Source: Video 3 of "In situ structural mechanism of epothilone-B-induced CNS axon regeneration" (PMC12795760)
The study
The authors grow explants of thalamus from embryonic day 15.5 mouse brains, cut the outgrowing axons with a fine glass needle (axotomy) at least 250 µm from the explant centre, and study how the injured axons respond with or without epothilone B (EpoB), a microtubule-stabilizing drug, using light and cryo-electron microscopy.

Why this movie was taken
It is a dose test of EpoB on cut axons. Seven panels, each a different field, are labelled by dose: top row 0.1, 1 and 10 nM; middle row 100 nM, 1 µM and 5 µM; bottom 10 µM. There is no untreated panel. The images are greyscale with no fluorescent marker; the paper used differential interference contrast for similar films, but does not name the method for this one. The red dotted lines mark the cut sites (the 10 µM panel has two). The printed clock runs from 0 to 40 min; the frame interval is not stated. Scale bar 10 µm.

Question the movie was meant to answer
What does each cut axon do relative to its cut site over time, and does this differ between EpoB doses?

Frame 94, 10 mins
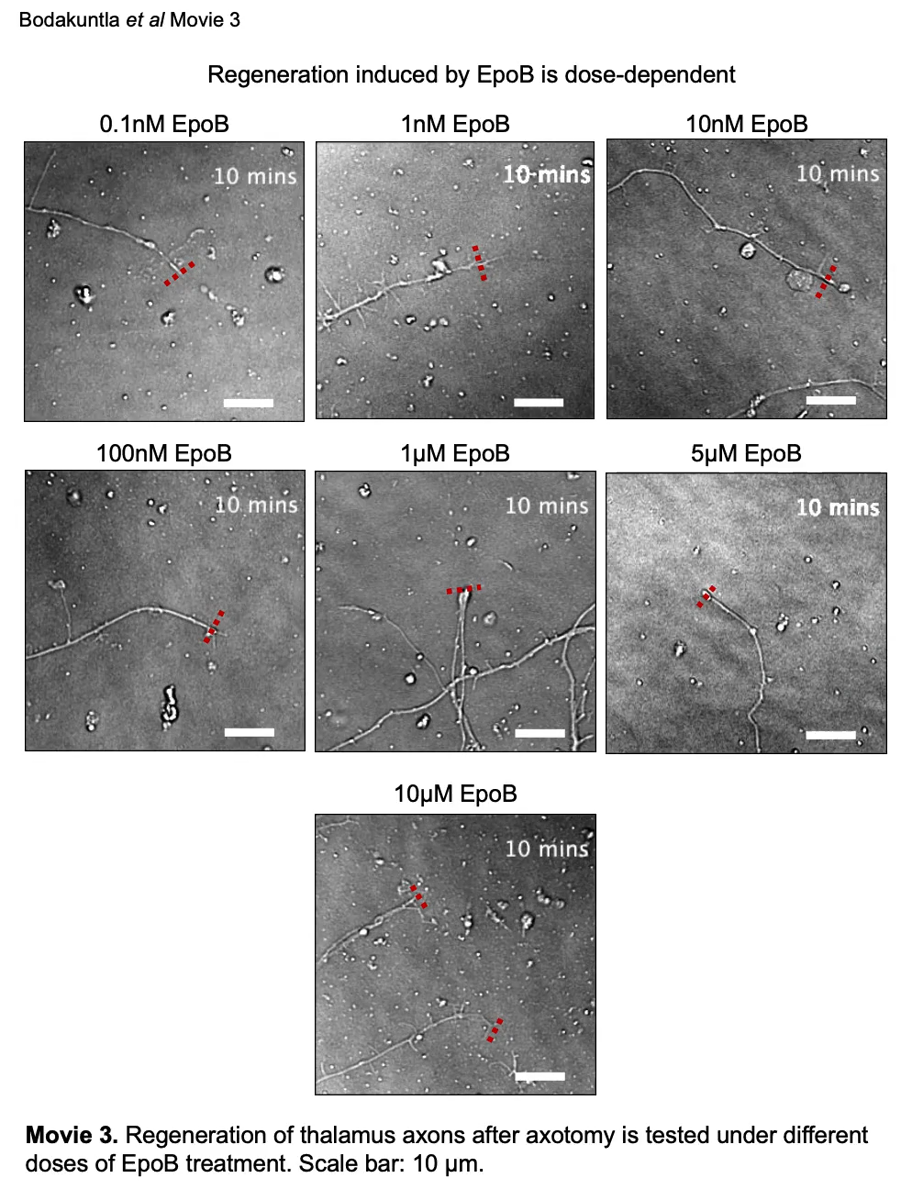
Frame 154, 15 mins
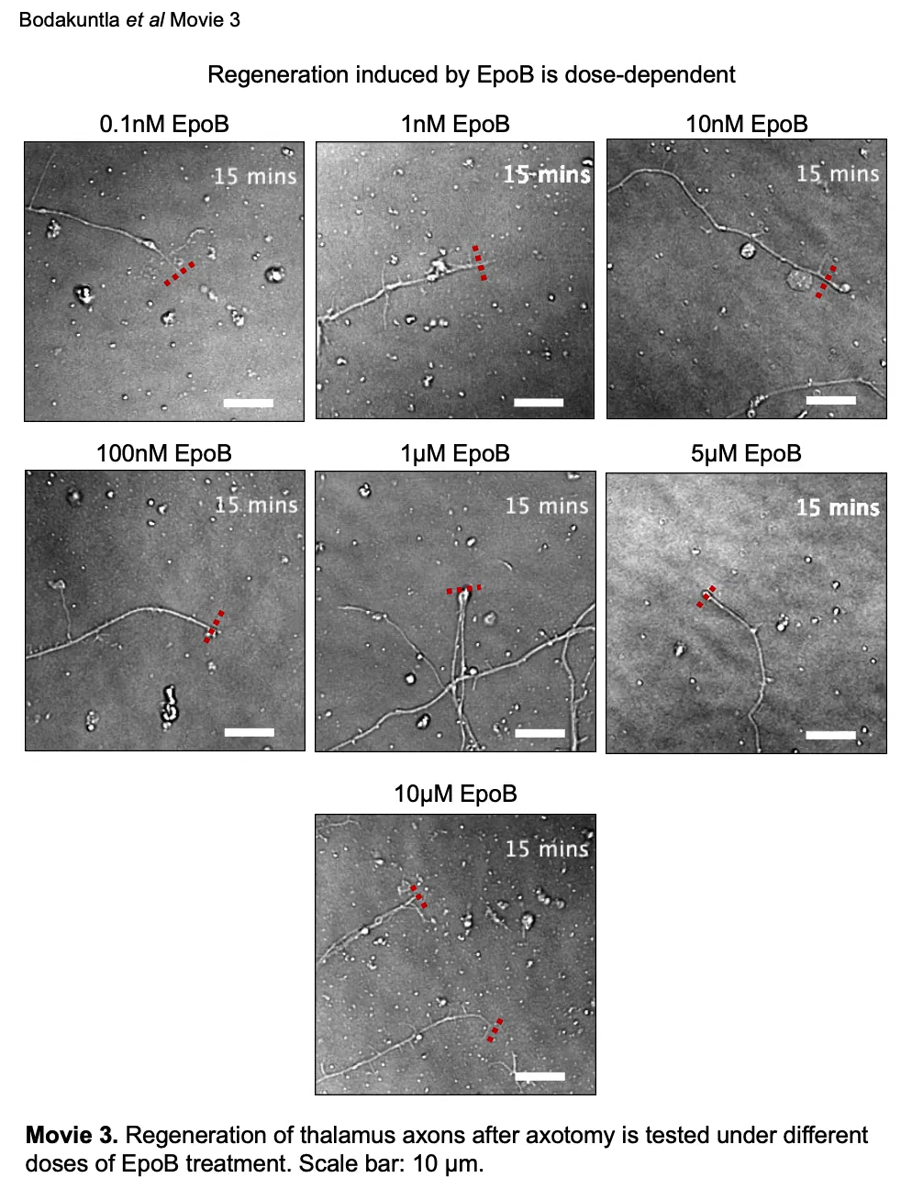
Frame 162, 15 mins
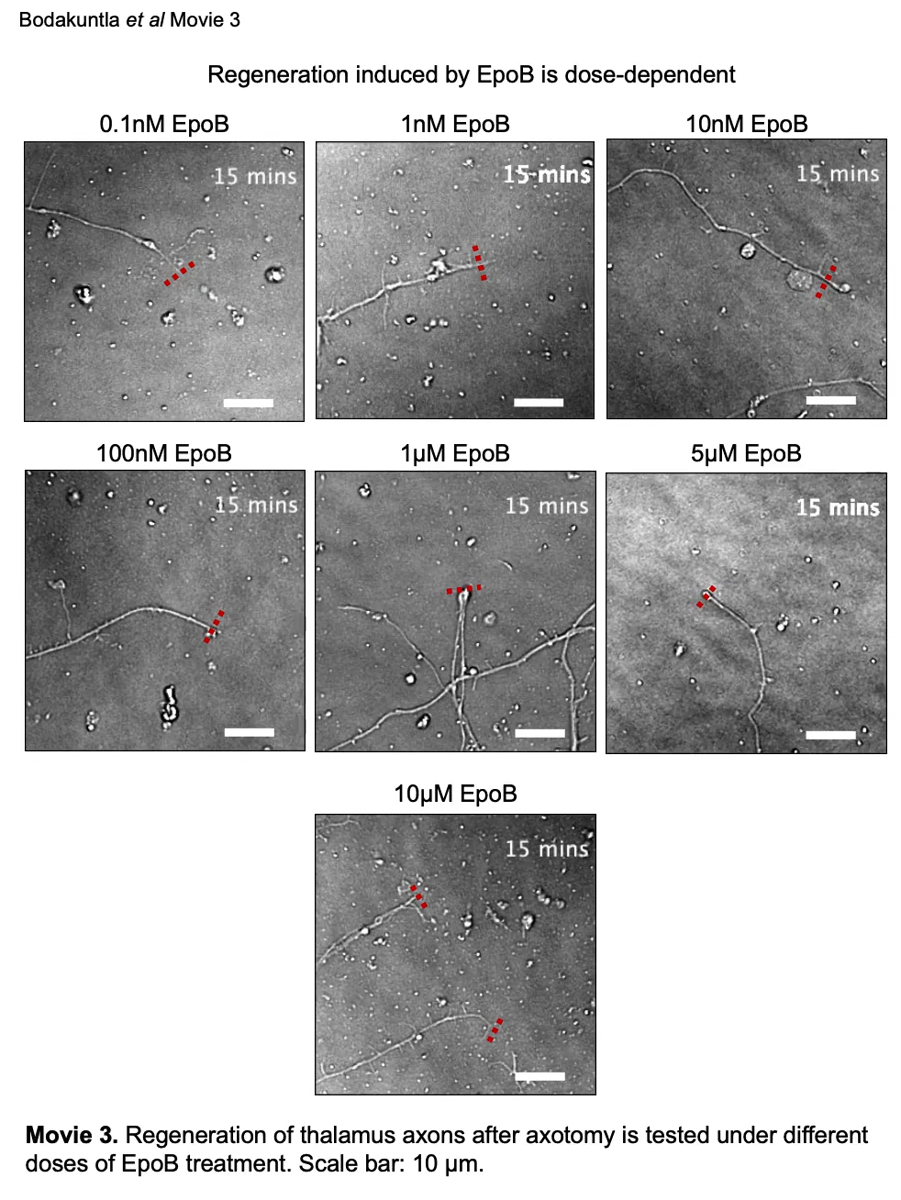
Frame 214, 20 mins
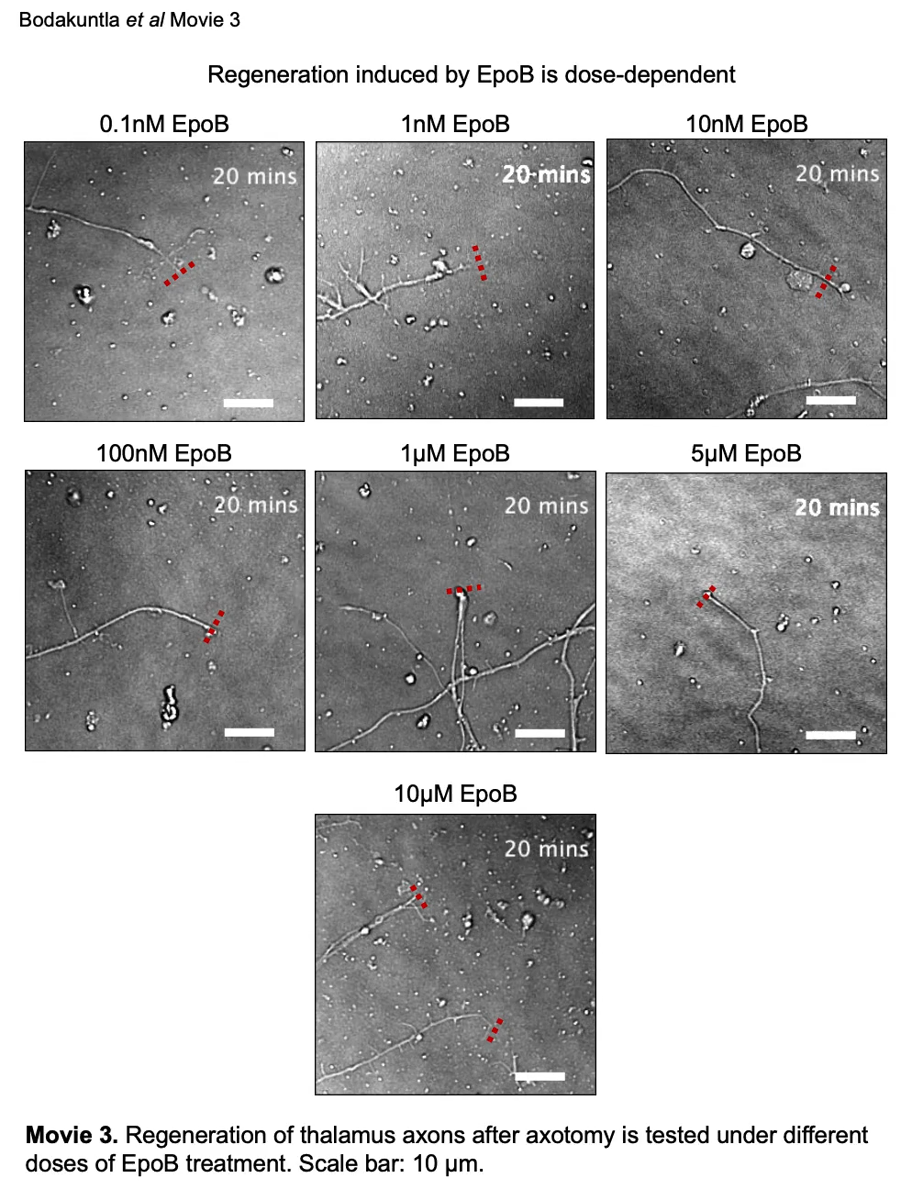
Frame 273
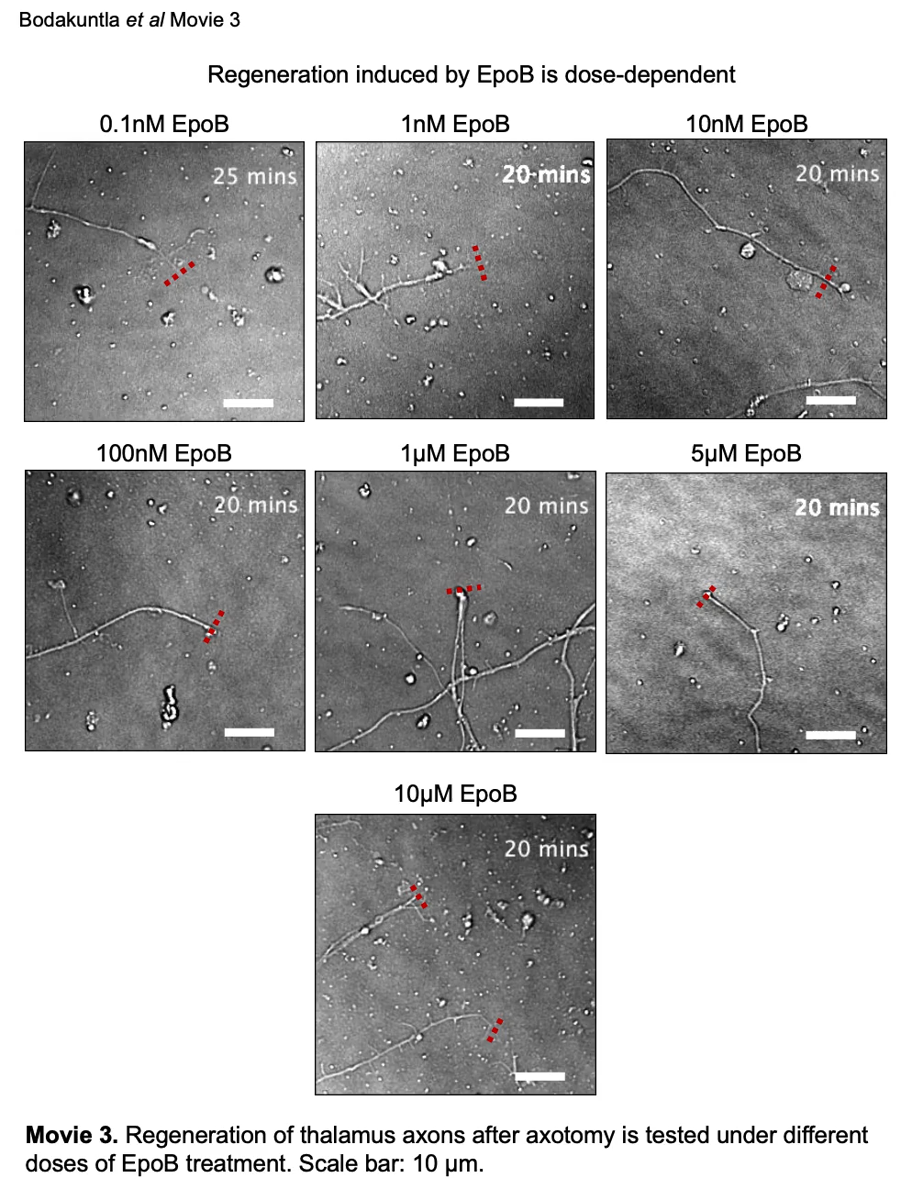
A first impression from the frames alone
A zone of strong protrusion moves along the injured shaft to the wound, and the tip withdraws before it arrives and then extends. Seen: spiky or splayed processes lie about 35 µm behind the cut at 10-15 min. Large branched structures stand 24-30 µm behind at 20 min, when the tip is about 2 µm short of the line. They are gone by 25 min, leaving a loop and a rougher shaft nearer the wound, and the tip is about 5 µm past the line. By 30 min the tip is about 10 µm past, with fine processes about 10 µm behind the cut. Inference: one package of actin and membrane travelled outward at about 2 µm/min and fed the regrowing tip. Established: actin waves in hippocampal neurites travel at 2-3 µm/min and the tip draws back as they approach. If it is a wave, a cut axon can still deliver growth-cone-like material from far behind to an end that has no growth cone. Rivals are a second axon's growth cone following this shaft, or unrelated local bursts sampled every 5 min.

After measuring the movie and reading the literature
Side branches near a cut axon, order uncertain
In the one cut nerve fibre where this was seen, big spiky side branches appeared 24-31 µm behind the wound and later pictures show branches nearer the wound, but nine snapshots whose time labels disagree with the paper's own figure cannot show one wave travelling to the tip.

What is needed to call this a travelling wave cannot be tested here: no actin label, one picture per printed 5 min, no way to tell one axon from two. What remains is one burst in one axon.

The order of the pictures is itself in doubt. Extended Data Fig. 1a, which cites this movie, shows the movie's 15 min picture as t = 0, its 0 min picture as t = 20 and its 40 min picture as t = 40 (by eye). They cannot both be right. Static detail favours movie order, whole-image and shading measures do not fully agree, and compression may bias the first.

Taken in movie order, the 1 nM axon shows a large growth-cone-like outburst at 20 min, with two branched structures about 24 and 31 µm behind the cut. Off-axis signal is 14145 units against 1738-5355 at the eight other times. Later protrusions lie nearer the wound: the centroid goes from -26.7 µm at 20 min to -13.7 at 30 and -10.2 at 35, though a changing debris cluster near -8 µm contributes. The tip is short of the line at 20 min and past it at 30. The field is steady. The first reader's separate sightings are therefore there.

The joining story is weaker. Before 20 min the centroid moves back and forth; side processes stand 20 µm behind the cut at 0-5 min; the 15 min structure is cut off by the panel edge; a bump at -24.5 µm stays in place from 30 to 40 min. The tip also falls back at 5 and 35 min, so the 20 min withdrawal is one swing of three. The reader's interval ended before the last.

Three explanations remain: separate local bursts (about 45%), growth cones of another axon following the shaft (about 30%; a side loop at 25 min and two tips beyond the cut at 40 min fit), and an intrinsic actin wave (about 25%). Waves at 2-3 µm/min with tip retreat and recovery are established in uninjured hippocampal neurites, with reports that disagree on net growth. Taxol at 50 nM makes such bursts non-processive.

No moving zone was seen in densely sampled Video 2 (0 of 1 movie, by eye, sensitivity unproven), and labelled Video 5 shows a stationary actin-rich swelling behind the cut. Five other dose panels were not scored. The source passages read do not discuss shaft protrusions; Fig. 2 was not opened.

The practical result is a caution: check this panel's clock against the raw files before drawing kinetics from it.

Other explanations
(1) Growth cone(s) of a second axon following this shaft, about 30%. For: the 20 min structures are long, branched and leave the shaft steeply; at 25 min a strand loops beside the shaft for several µm; at 40 min two fine tips lie beyond the cut. Against: the shaft behind is not lastingly thicker (shaft signal 202 at 0 min, 175 at 40 min in the -34 to -30 bin), though DIC is a weak measure of thickness.
(2) Intrinsic actin / growth-cone-like wave, about 25%. For: growth-cone-like shape, tip retreat then advance, and a tipward shift at a rate of the order of published 2-3 µm/min. Against: measured centroid rate is lower (1.1), no actin label, 5 min gaps, two structures at once, no steady progression at 0-20 min, disputed order, 0 of 1 in Video 2.
(3) Independent of these: wrong order in the movie panel or wrong panels in the figure. Static detail in the 1 nM panel gives exactly the movie order, but codec carry-over could produce that; the whole-image measure puts the 20 min picture first; background shading gives (15, 5, 10, 0, 25, 35, 40, 30, 20 min), although shading returns movie order for 0.1 nM and 5 µM. Not resolved.

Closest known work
PMC5741660 (opened), nearest: actin waves in hippocampal neurites at 2-3 µm/min; the growth cone retracts toward the wave, merges, then advances; no net boost of growth. Same: growth-cone-like shape, retreat then advance. Differs: uninjured 1-2 DIV neurons, labelled, densely sampled. Left as new if real: the same in a cut, EpoB-treated thalamic axon, which is not shown here. PMC4805541 (opened): waves widen the shaft and precede growth spurts; 50 nM Taxol makes the bursts non-processive. PMC4642265 (abstract only): actin waves along axons, and axon healing after laser disruption of microfilaments. PMC5478281 (abstract only): shafts of explant axons zip and unzip.

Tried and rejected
Stage drift: rejected, debris shift <=0.15 px. Strict automatic tip tracing: failed, not used. Shaft thickness to tell a follower axon from a wave: inconclusive. Seriation to settle figure against movie: conflicting, possibly biased by compression. Video 2 as a dense repeat: nothing seen, by eye. Literature searches for actin waves after axon lesion: only PMC4642265 as a near match. Not run: protrusion measurement in the other six panels, and masking of the debris cluster.

